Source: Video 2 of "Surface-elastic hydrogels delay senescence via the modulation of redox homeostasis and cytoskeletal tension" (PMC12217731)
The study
The authors culture primary human bone marrow-derived mesenchymal stem cells (MSCs) on gelatin-based hydrogels of soft, moderate or hard surface elasticity, on a stepwise soft-to-moderate-to-hard series, or on rigid tissue culture dishes (TC), and examine cell ageing, redox state, cytoskeleton and cell function.

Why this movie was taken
It appears to belong to the cell motility assay. MSCs serially passaged on TC or gels were reseeded on TC for two days before filming; early- and late-passage cells were also compared. The caption gives only the video number, so the passage and prior substrate of these cells are unknown. Single-panel, label-free phase contrast from an incubation monitoring system. Coloured numbers and lines are manual tracks of the centres of cell nuclei (MTrackJ in Fiji); colours only distinguish tracks. Methods state 18 h of recording at 15 min intervals; the file has more distinct frames than this implies, so time per file frame is uncertain. No clock or scale bar is visible in the supplied frames.

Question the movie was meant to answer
How far and how fast do individual MSCs move under this condition?

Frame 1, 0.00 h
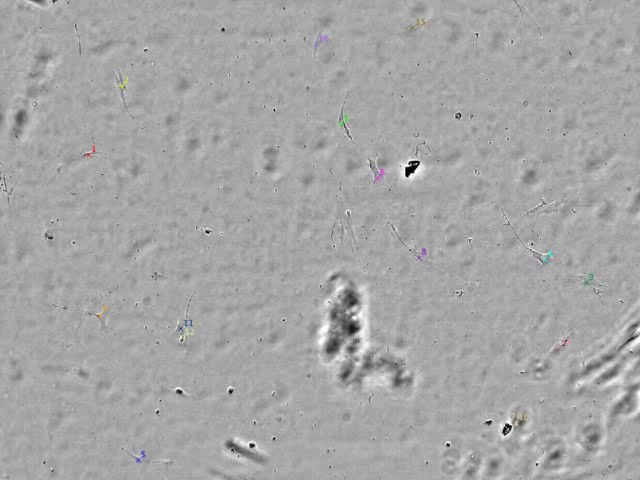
Human mesenchymal stem cells crawl singly over stiff culture plastic, two days after being reseeded from earlier culture on gel or plastic. Work on fibroblast-like cells shows how such cells generally move: actin polymerisation pushes a lamellipodium forward, integrin adhesions grip the protein-coated dish, and actomyosin contraction pulls the nucleus along and peels off the rear. Speed depends on the balance of grip, contraction and adhesion turnover, and persistence on how long one front stays dominant. The experiment follows each nucleus to ask how far and fast cells travel; MSCs commonly become larger, flatter and slower as they age in culture.

At the start the cells are attached, spread and sparse, with most far from any neighbour, so contact should rarely steer them. Many are spindle-shaped, meaning they already have a long axis. Cell 8 is stretched between two thin opposite processes, with no obvious winner between its ends. The cell to its right has its nucleus near a broader end and one long, thin process behind, probably a tail that has not yet released, though direction cannot be read from one frame. Cells 11 and 12 lie almost touching, either neighbours or recent daughters. The large blurred clump is out of focus and is probably not part of the attached, crawling population.

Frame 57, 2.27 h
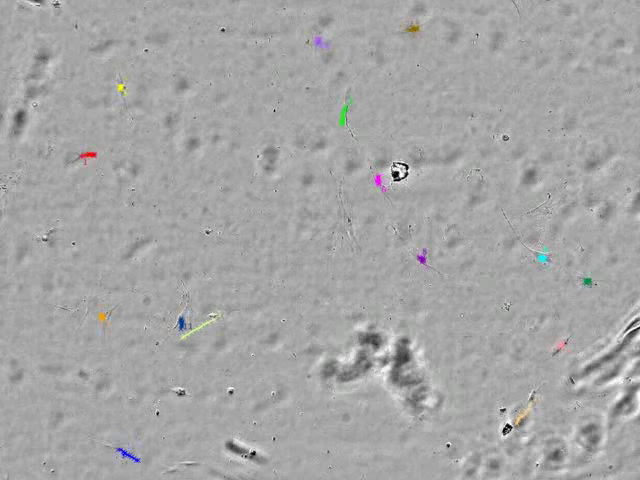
The cells now sort into a few that travel and many that stay nearly in place, so attachment alone does not produce movement. Cell 12 goes farthest: after about half an hour with little net movement it leaves cell 11 along an almost straight path behind a thin process reaching ahead, gains most of its ground between about 0.7 and 2.0 h, and slows at the end, while cell 11 shifts only slightly. One stable front probably drove that run. Contact repulsion or separation of recent daughters could explain its start, but no division was seen here. Cell 5 also makes a directed move, and an untracked cell that began just behind it leaves in the opposite direction, so repulsion or daughter separation could apply there too. The cell beside the dark debris near the bottom edge advances without an obvious attached neighbour pushing it.

Cell 8 keeps its opposed processes and its nucleus only jitters, as expected if traction from the two ends nearly balances. The cell to its right likewise barely advances and its long process stays attached, so that process may be an anchor rather than a tail about to release. The blurred clump pivots and refolds as one mass, supporting the view that it is loosely held or floating, not crawling.

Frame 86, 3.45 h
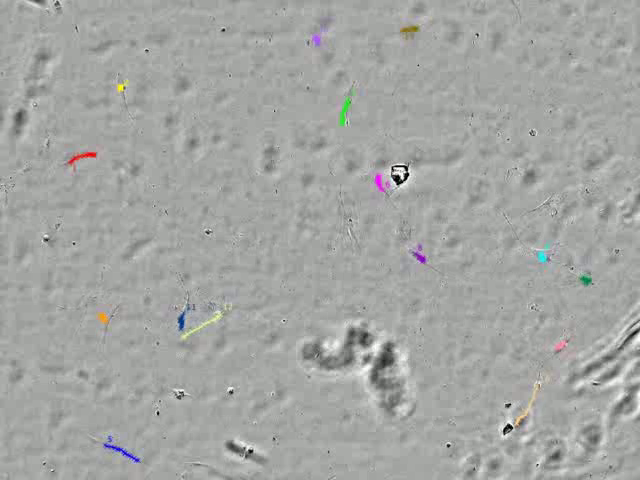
The travelling cells hold their polarity while cell 12's run fades. Cell 5 advances steadily along the line of its thin forward process, and cell 1 and the cell beside the dark debris also keep going; the latter is now the fastest and gains more ground here than in the whole of the previous interval. These last two bend gently rather than reversing, which fits a front that is re-aimed while the rear stays the rear. Cell 12 creeps on at less than half its earlier mean pace, so its early speed was a burst. Its front may have lost dominance or its adhesions may have strengthened; phase contrast cannot tell which.

Cell 8 now begins a small shift away from its long process, mostly late in the interval. That suggests its balance of traction is tipping, with the long process becoming the tail, though the step is barely beyond its earlier jitter. Its neighbour to the right stays anchored. The blurred clump holds nearly still, then jumps sideways as a unit, more like drifting material than crawling.

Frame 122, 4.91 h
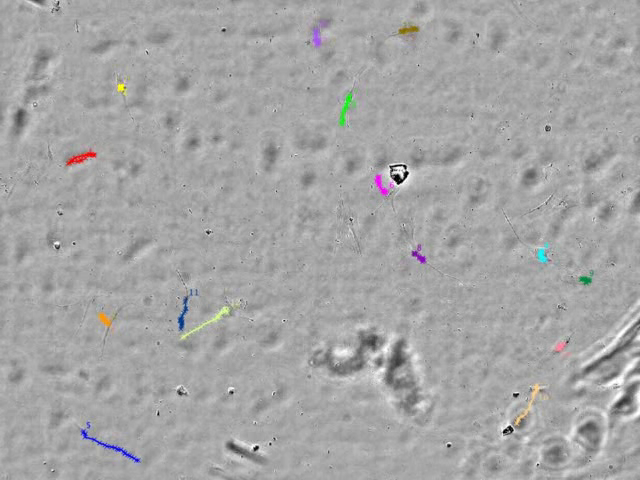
The cell beside the dark debris near the bottom edge stops travelling in order to divide. Early in the interval it draws in its forward process and rounds up; by about 4.3 h two similar compact bodies lie either side of the end of its track, and by 4.9 h they stretch apart in a line across its old direction of travel. Adherent cells in general dismantle adhesions and round up before mitosis (PMC6122981), so this halt belongs to the cell cycle and need not mean that a front failed. The nuclear track simply waits between the two daughters.

Cell 5 continues along its line until about 4.4 h, then turns sharply with no clear stop, toward the side on which its thin process now lies. Cell 1's thickened track suggests it doubled back over its own path. Its front probably lost dominance to the opposite end, making this a weaker case for stable polarity than I gave earlier.

Cell 11 was nearly still, but now advances steadily along the line of its thin process, away from where cell 12 started. Cell 12 only creeps forward.

Cell 8's early shift does not continue, so I no longer read it as tipping traction. A fine strand is now clear between it and cell 6, and its opposite process looks longer, which would fit a cell anchored at both ends. The blurred clump still wobbles and drifts as one mass.

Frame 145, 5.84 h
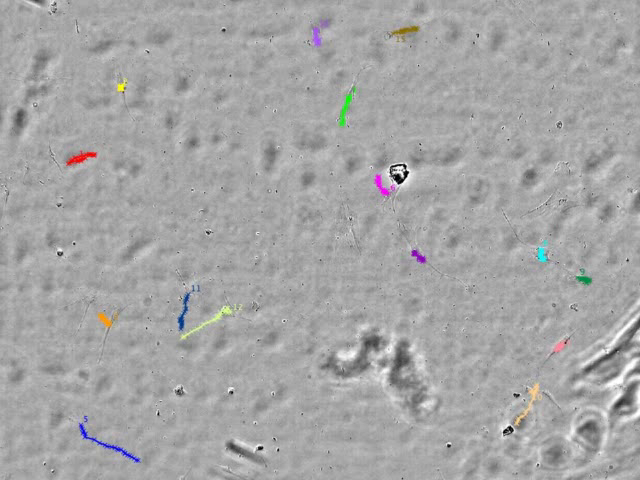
The two daughters of the cell beside the dark debris, cell 10, spread and part. One becomes a curved, then straight, spindle that by the end lies clear of its sister on the side away from the small dark particle; the track follows the other daughter, which stays nearer the particle and begins to put out a process. In other cells, daughters usually respread along retraction fibres into the mother's footprint (PMC7614879). Here they spread across the mother's line of travel, so the division axis has probably reset the direction of movement.

Cell 5 keeps to its new heading in small, even steps, so its sharp turn has lasted. A new front probably won over the old one without a long pause. Cell 15 advances along its line at a similar pace, cell 11 also keeps creeping forward, and cell 12 stays parked.

Cell 8 shows that a stationary nucleus need not mean an inactive cell. Its long process away from cell 6 extends, and its tip now looks slightly fanned, as if it were spreading and probing the dish, while the nucleus hardly moves. That process therefore looks more like an active protrusion than a passive tail, with grip at the opposite end probably holding the cell back. Nuclear tracks miss this activity. One arm of the blurred clump folds inward without any sign of crawling.

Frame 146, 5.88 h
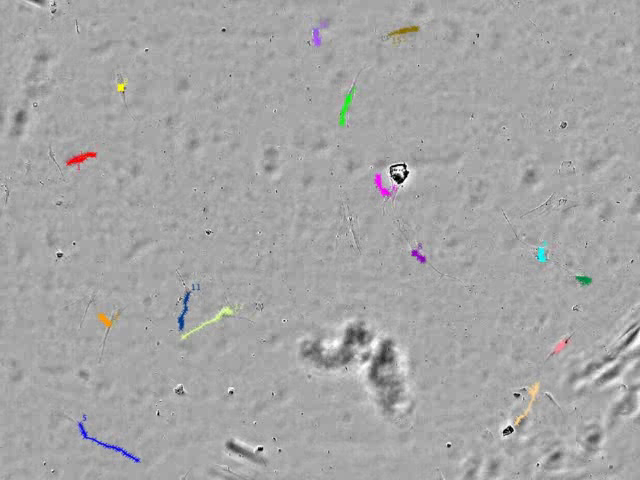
The attached cells barely shift their nuclei over this single sampling step, probably about 15 min: cell 5 adds nothing measurable to its new heading and cell 12 stays parked. At their present pace the crawling cells move only a fraction of a nuclear width per step, so one step cannot show a pause. Protrusion is easier to see: the tracked daughter of the cell beside the dark debris reaches out a thin process directed away from its sister.

The blurred clump, by contrast, shifts sideways as one folded mass, by over half the length of cell 11's whole track, while cells and debris on the dish stay put. The dish itself therefore did not shift, and no tracked cell has yet made so large a single step. The out-of-focus material near the lower right edge also rearranges, so both are probably suspended and carried by movement of the medium.

Cell 8 keeps its thin process extended and a broader, two-edged body toward cell 6, which fits continued grip at both ends. A gap is visible between cells 8 and 6, so the connecting strand I described earlier is uncertain, and cell 8 may be gripping only the dish.

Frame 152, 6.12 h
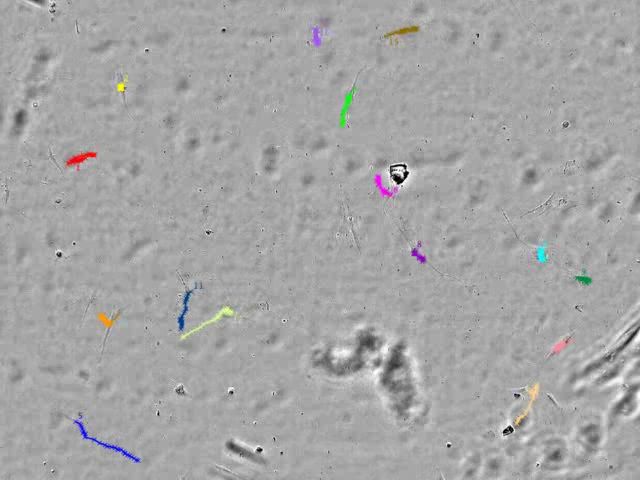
Cell 5 keeps moving, but its new heading is not fixed. Its nucleus takes another short step, this time bending back toward its earlier straight course and toward the thin process ahead of it. That process probably still grips the dish and pulls, so the sharp turn looks more like a detour than full repolarisation. The tracked daughter beside the dark debris keeps its thin process pointed away from the division site, and its nucleus starts to follow.

Cell 8 keeps probing while its nucleus stays put. The tip of its long process reaches slightly farther, and on the opposite side a fine extension now runs almost to cell 6. This revives the possibility of contact between them, though the strand is too faint to tell touching from lying close. Protrusion at both ends, with no net pull on the nucleus, fits balanced traction. Cells 11 and 12 remain parked.

The folded clump drifts sideways again without changing shape. The picture holds for six file frames and then updates in one step, as expected if each update is one 15 min sample, so this displacement is one sample's drift.

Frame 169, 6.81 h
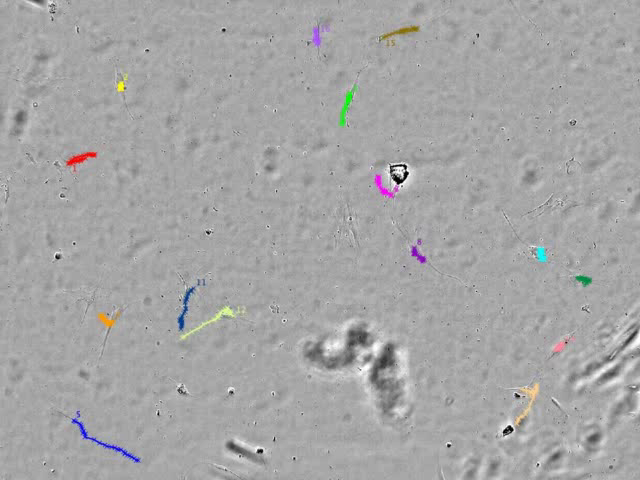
The tracked daughter of cell 10 moves off behind a long, thin process that points away from its sister and runs past the small dark particle. The sister creeps the opposite way as a compact spindle. The sharp corner in the track therefore records a division and a new polarity set roughly along the division axis, rather than one undivided cell that paused and chose a new front. The particle could still guide the process or be there by chance. Cell 15 gains more along its existing line than cell 5 does, while cells 5, 11 and 12 add only small steps.

Cell 8's nucleus still holds its place, but its shape changes unequally. The side facing cell 6 narrows toward a single thin strand and a gap now separates them, whereas the opposite process keeps its reach. Contact therefore was not sustained, if it occurred, and grip on the dish alone can explain the anchoring. The folded clump keeps drifting as a unit.

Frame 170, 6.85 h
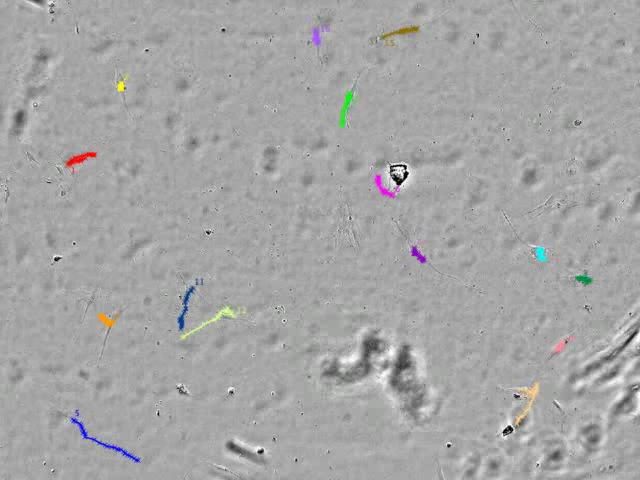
The attached cells pause at the level of their nuclei, while cell 8 reshapes its ends. Its side facing cell 6 again shows two edges instead of a single strand but reaches no farther. The narrowing I described last time was therefore probably a brief fluctuation in a thin, faintly visible margin, not lasting withdrawal from that side. The opposite process keeps its reach, and its faint tip looks slightly more fanned, though the gain is barely resolvable. Small local actin-driven protrusions could produce both changes without shifting the nucleus while the cell stays gripped at both ends.

The tracked daughter beside the dark debris adds nothing clear to its path, though the thin process ahead of it stays extended. Cells 5, 11 and 12 hold position. The folded clump shifts sideways again, and its outer arm swings outward while debris on the dish stays put, which still fits loosely held material carried by the medium.

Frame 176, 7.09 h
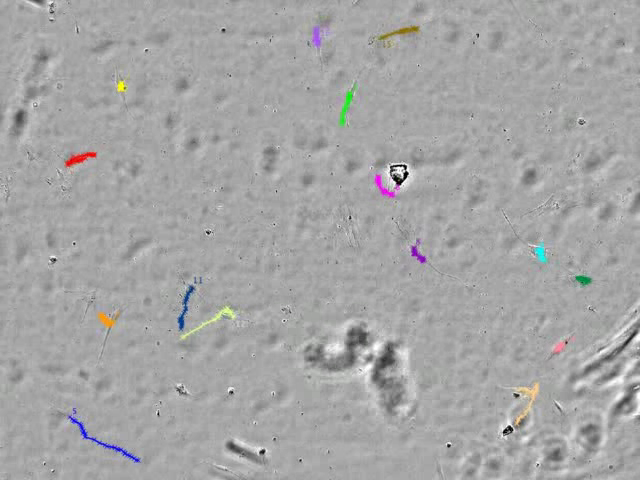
Cell 5 edges forward again toward its thin leading process, so it keeps going in short steps, at a little over half the mean pace of its first run. That fits a front that has kept its grip but pulls the nucleus less strongly or less often. The tracked daughter beside the dark debris also seems to add a little to its path away from the division site, though the gain is close to tracking error. Cell 12 makes a small step at the end of its path, while cell 11 stays parked.

Cell 8's nucleus nudges toward the side facing cell 6, where the two-edged process is clearer. The opposite process stays extended, but its far end is fainter and I cannot tell whether it has shortened. The shift is within earlier jitter, so balanced traction remains the simplest reading.

The folded clump makes another sideways jump with its shape largely kept, again as loosely held material would.

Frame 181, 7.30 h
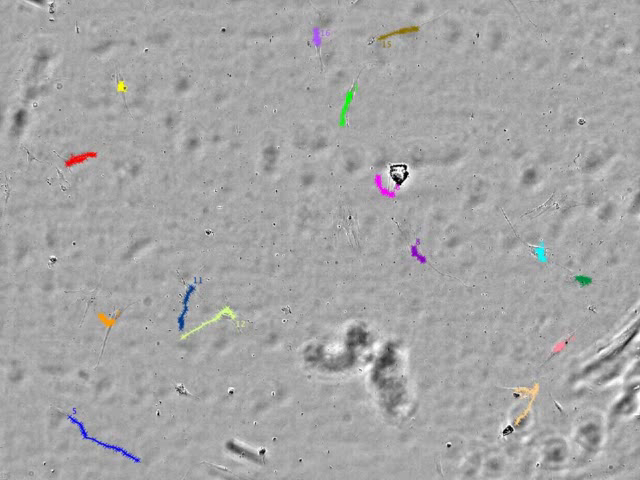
No cell visibly advances in this step, and the drifting clump also holds its place and fold. Because even that loosely held material is unchanged, the whole picture probably still belongs to one camera sample, so the stillness says little about whether the cells have paused.

The image does sharpen at the end, most likely from compression, and that settles one open point: cell 8's long process reaches as far as before, so the fainter far end I noted last time was not retraction. Its side facing cell 6 varies between a single strand and two faint edges while nothing else moves. I therefore withdraw the reading of small actin-driven changes there at 6.81 and 6.85 h, since image quality alone can produce them. Cell 8's lasting two-ended spread and nearly fixed nucleus still fit balanced grip on the dish. Whether cell 5 keeps its course and the tracked daughter of cell 10 keeps travelling away from its sister remains untested.

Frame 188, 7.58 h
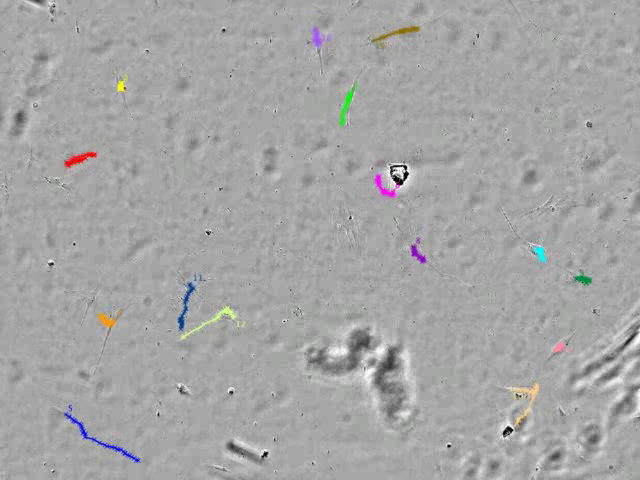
Cell 5 now answers part of the question left open last time: it keeps its forward course. Its nucleus advances again, in small steps, toward the thin process ahead, so that front still grips and pulls, somewhat more slowly than in the first run. Cell 15 also gains a short distance along its existing line, consistent with polarity that has survived its slow phase. The tracked daughter beside the dark debris adds too little to exceed tracking error, but its long process still points away from the sister, which lies as a compact spindle on the far side of the division site. Cells 11 and 12 stay parked.

Cell 8's nucleus does not move and its long process reaches as far as before, so two-ended anchorage on the dish still fits best. The process facing cell 6 looks like a clearer single strand, but image quality has already misled me there.

The folded clump shifts one way early, then back the other way late, without lasting displacement. A back-and-forth sway fits loosely held material rocked by the medium far better than crawling.

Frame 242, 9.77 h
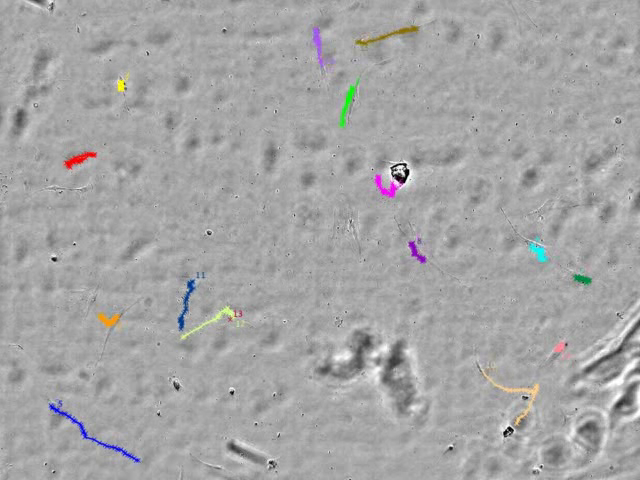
The tracked daughter of cell 10 now makes a sustained run away from the division site. Its nucleus follows a thin, bright process ahead, fastest around mid-interval, and path and process bend together. The front therefore probably pulls the nucleus and can steer without losing dominance. Its sister stops instead, and spreads into a branched shape beside the suspended material, so two daughters of one division behave differently. Near the bottom edge an untracked cell rounds up and then appears as two rounded bodies by about 9.5 h, probably a second division.

Cell 5 advances in small, steady steps, and cell 15 keeps its line. The cell beside cell 15 leaves a long pause and moves along its thin process, mostly in the second half.

A new track, 13, appears at about 8.7 h beside cell 12 as a single point, and track 12 stops changing at the same time. The tracker has probably ended or mislabelled this cell; I see no mitotic rounding there.

Cell 8 remains anchored, but its right-hand neighbour edges toward its long process, which further weakens my first idea that this was a tail. The folded clump only drifts slightly and tightens one arm.

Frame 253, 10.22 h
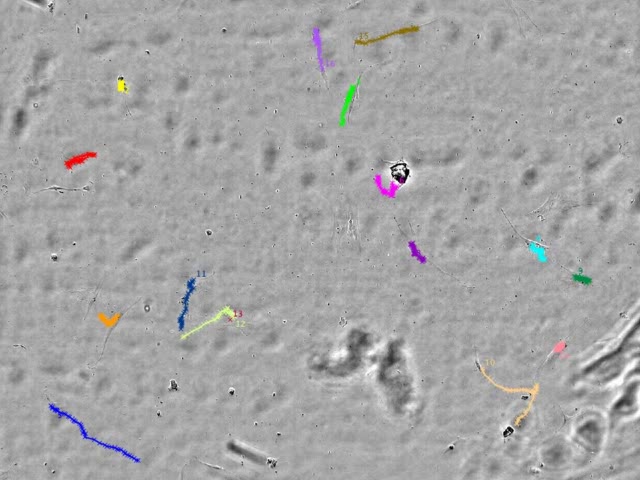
The tracked daughter of cell 10 keeps its run going over what is probably one sampling step. Its nucleus advances along its curved path by about as much as in recent steps, and the thin process ahead also reaches a little farther, so front and nucleus still move together. Cell 16 creeps toward its thin process by an amount close to tracking error. Cell 5 adds nothing measurable, and cell 11 stays put. Near the bottom edge the two rounded bodies flatten and spread again, as daughters do after division.

Tracks 12 and 13 do not change at all, labels included, so they say nothing about whether that cell moves.

Cell 8 still holds its nucleus between two extended processes, as balanced grip would predict; any gain at its long tip is within image-quality variation. The folded clump shifts sideways nearly intact, and a small ring-shaped particle appears near the cell left of cell 11, probably carried in by the medium.

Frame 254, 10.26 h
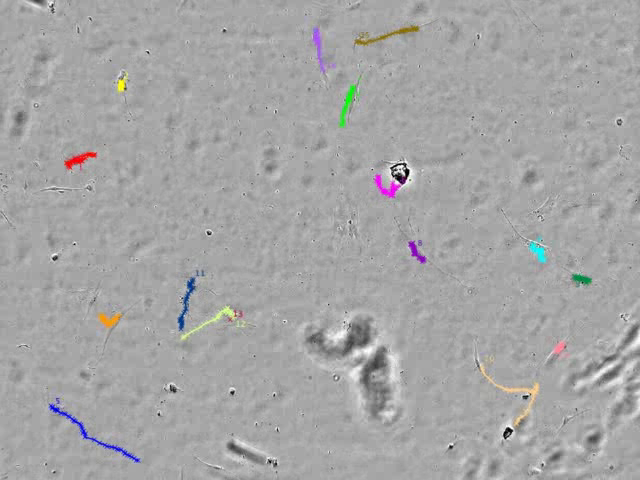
Cell 10's front grows over this single short step while the attached cells' nuclei hardly move. The thin process ahead of its nucleus, in line with the end of its curved path, now shows two parallel edges and reaches clearly farther than one sample earlier. Strands beside cells 11 and 12 become clearer at the same time, so image quality may add to the effect, but the earlier picture was sharp too and showed a shorter process. Protrusion is therefore probably running ahead of nuclear movement. Cell 8 keeps two separate edges toward cell 6 and its long opposite process, still consistent with balanced grip. A small ring now lies at that process's tip, but is probably a particle, not a new protrusion.

The ring left of cell 11 has gone and another appears beside the folded clump, whose two arms swing and close together. Such abrupt changes, while the cells stay put, again fit suspended material moved by the medium.

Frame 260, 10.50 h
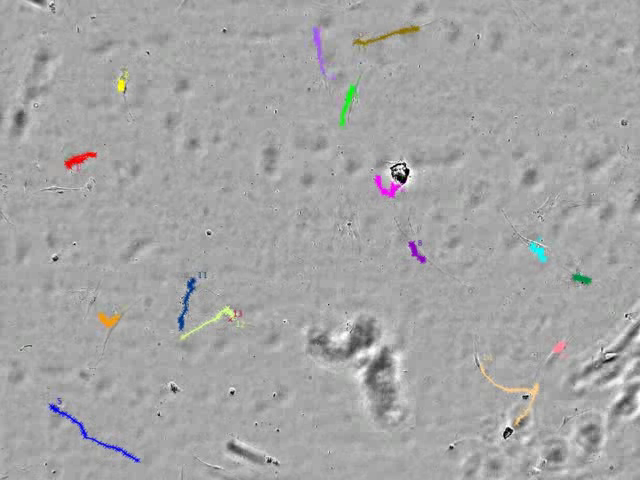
Cell 16 gains most over this interval, showing that its front can still pull after a slow phase. Its nucleus takes a short step along its existing line toward the thin process ahead, so its polarity has probably survived. Cell 10 may also edge behind its tapered process, but the gain is close to tracking error. The tip of that process lies slightly farther forward again, so its front is probably still extending while the nucleus lags. Cell 11 stays put, and tracks 12 and 13 remain unchanged, as ended tracks would.

Cell 8 keeps its nucleus between two edges toward cell 6 and a long opposite process, consistent with continued balanced grip. The small ring at that process's tip stays in place but fades, so it may be a particle stuck to the dish or the cell. The ring beside the folded clump, by contrast, vanishes while the clump shifts sideways nearly intact, and the blurred rounded material near cell 10 rearranges, as suspended material would.

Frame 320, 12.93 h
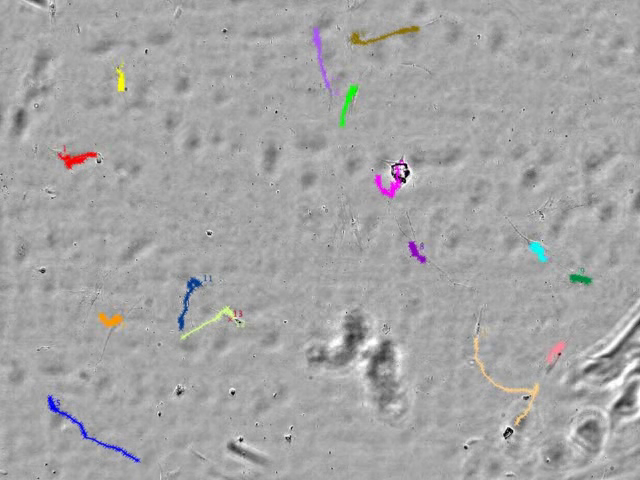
Cell 10's front keeps extending and pulling the nucleus after it, so this daughter's run is sustained and steerable. The nucleus rounds the bend and gains most in the first half, then slows, while the narrow process ahead reaches well beyond its earlier limit. It brings cell 10's tip close to the end of cell 8's long process; I see no contact, but these two cells could soon test whether contact redirects them.

Cell 16 also advances along its old line. Several slower cells stir, mostly late: cell 1 turns off its doubled-back path, cell 5 bends slightly, cell 14 leaves its long-held place, and cell 6 moves across the edge of the large dark debris. Cell 11 turns and creeps sideways off its old line. Such scattered restarts fit each cell re-forming its own front rather than a shared cue.

Cell 8 stays anchored. Tracks 12 and 13 are still unchanged and cannot report on that cell. The suspended clump refolds one arm.

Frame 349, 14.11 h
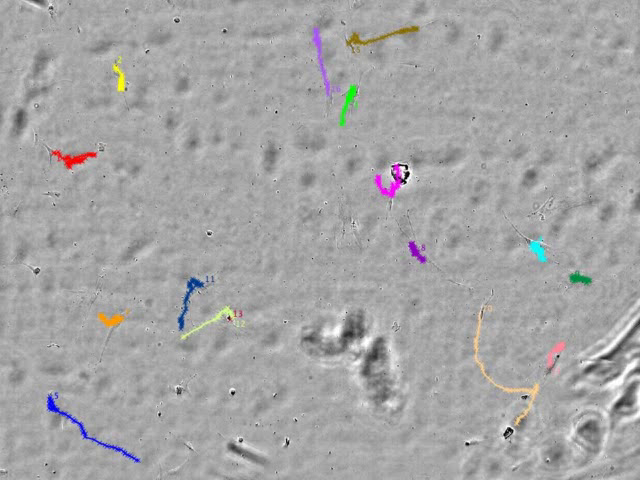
Cell 10 sustains its run, with nucleus and front advancing together. The narrow process keeps extending at a nearly steady pace and bends around the end of cell 8's long process, while the nucleus gains slightly more, so the part ahead of it shortens a little. Protrusion and forward pull are therefore both active. The two tips now lie almost side by side with a small gap. The bend could be an early response to cell 8, but the process was already curving and no touch or collapse is visible, so contact guidance is not shown.

Cell 6, still lying against the large dark debris, puts out a new thin process toward cell 8's nearer arms, so those two cells are also closing their gap.

Cell 1 continues on its new course behind its thin process, and cell 2 makes a short sideways turn after long being nearly still. Both weakly support independent repolarisation. Cell 8's nucleus and long process stay in place, as balanced grip predicts. Cell 11 creeps on sideways, and the suspended clump only shifts one arm outward.

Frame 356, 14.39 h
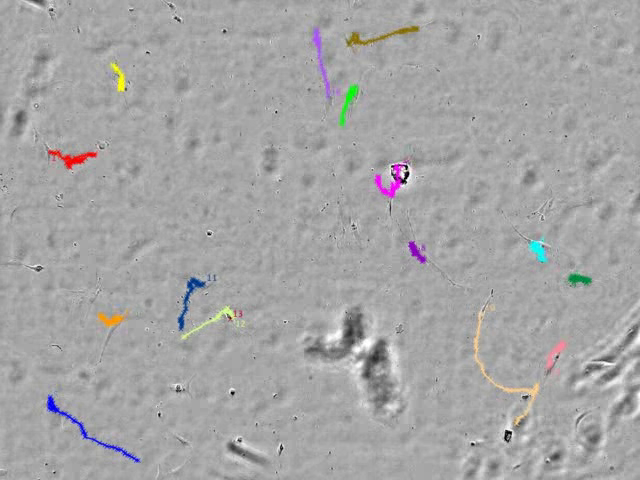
Cell 10's front shows no new protrusion, and its nucleus gains almost nothing, so the run has paused with the nucleus still behind its narrow process. The tip has not advanced, although the process is now imaged more sharply. It has not retracted either, which suggests that the front still grips the dish. A gap still separates it from cell 8's long process, so this close approach has produced no visible contact, collapse or turning away. The picture seems to update only once or twice, too briefly to call the run over.

Cell 6's new process becomes a continuous strand that ends close to the nearer of cell 8's two arms. Cells 1 and 2 add tiny steps along their new headings, close to tracking error. Cell 8's long process looks crisper but reaches no farther, and its nucleus stays put, as balanced grip predicts. The suspended clump drops one arm early, then holds, while the cells on the dish stay still.

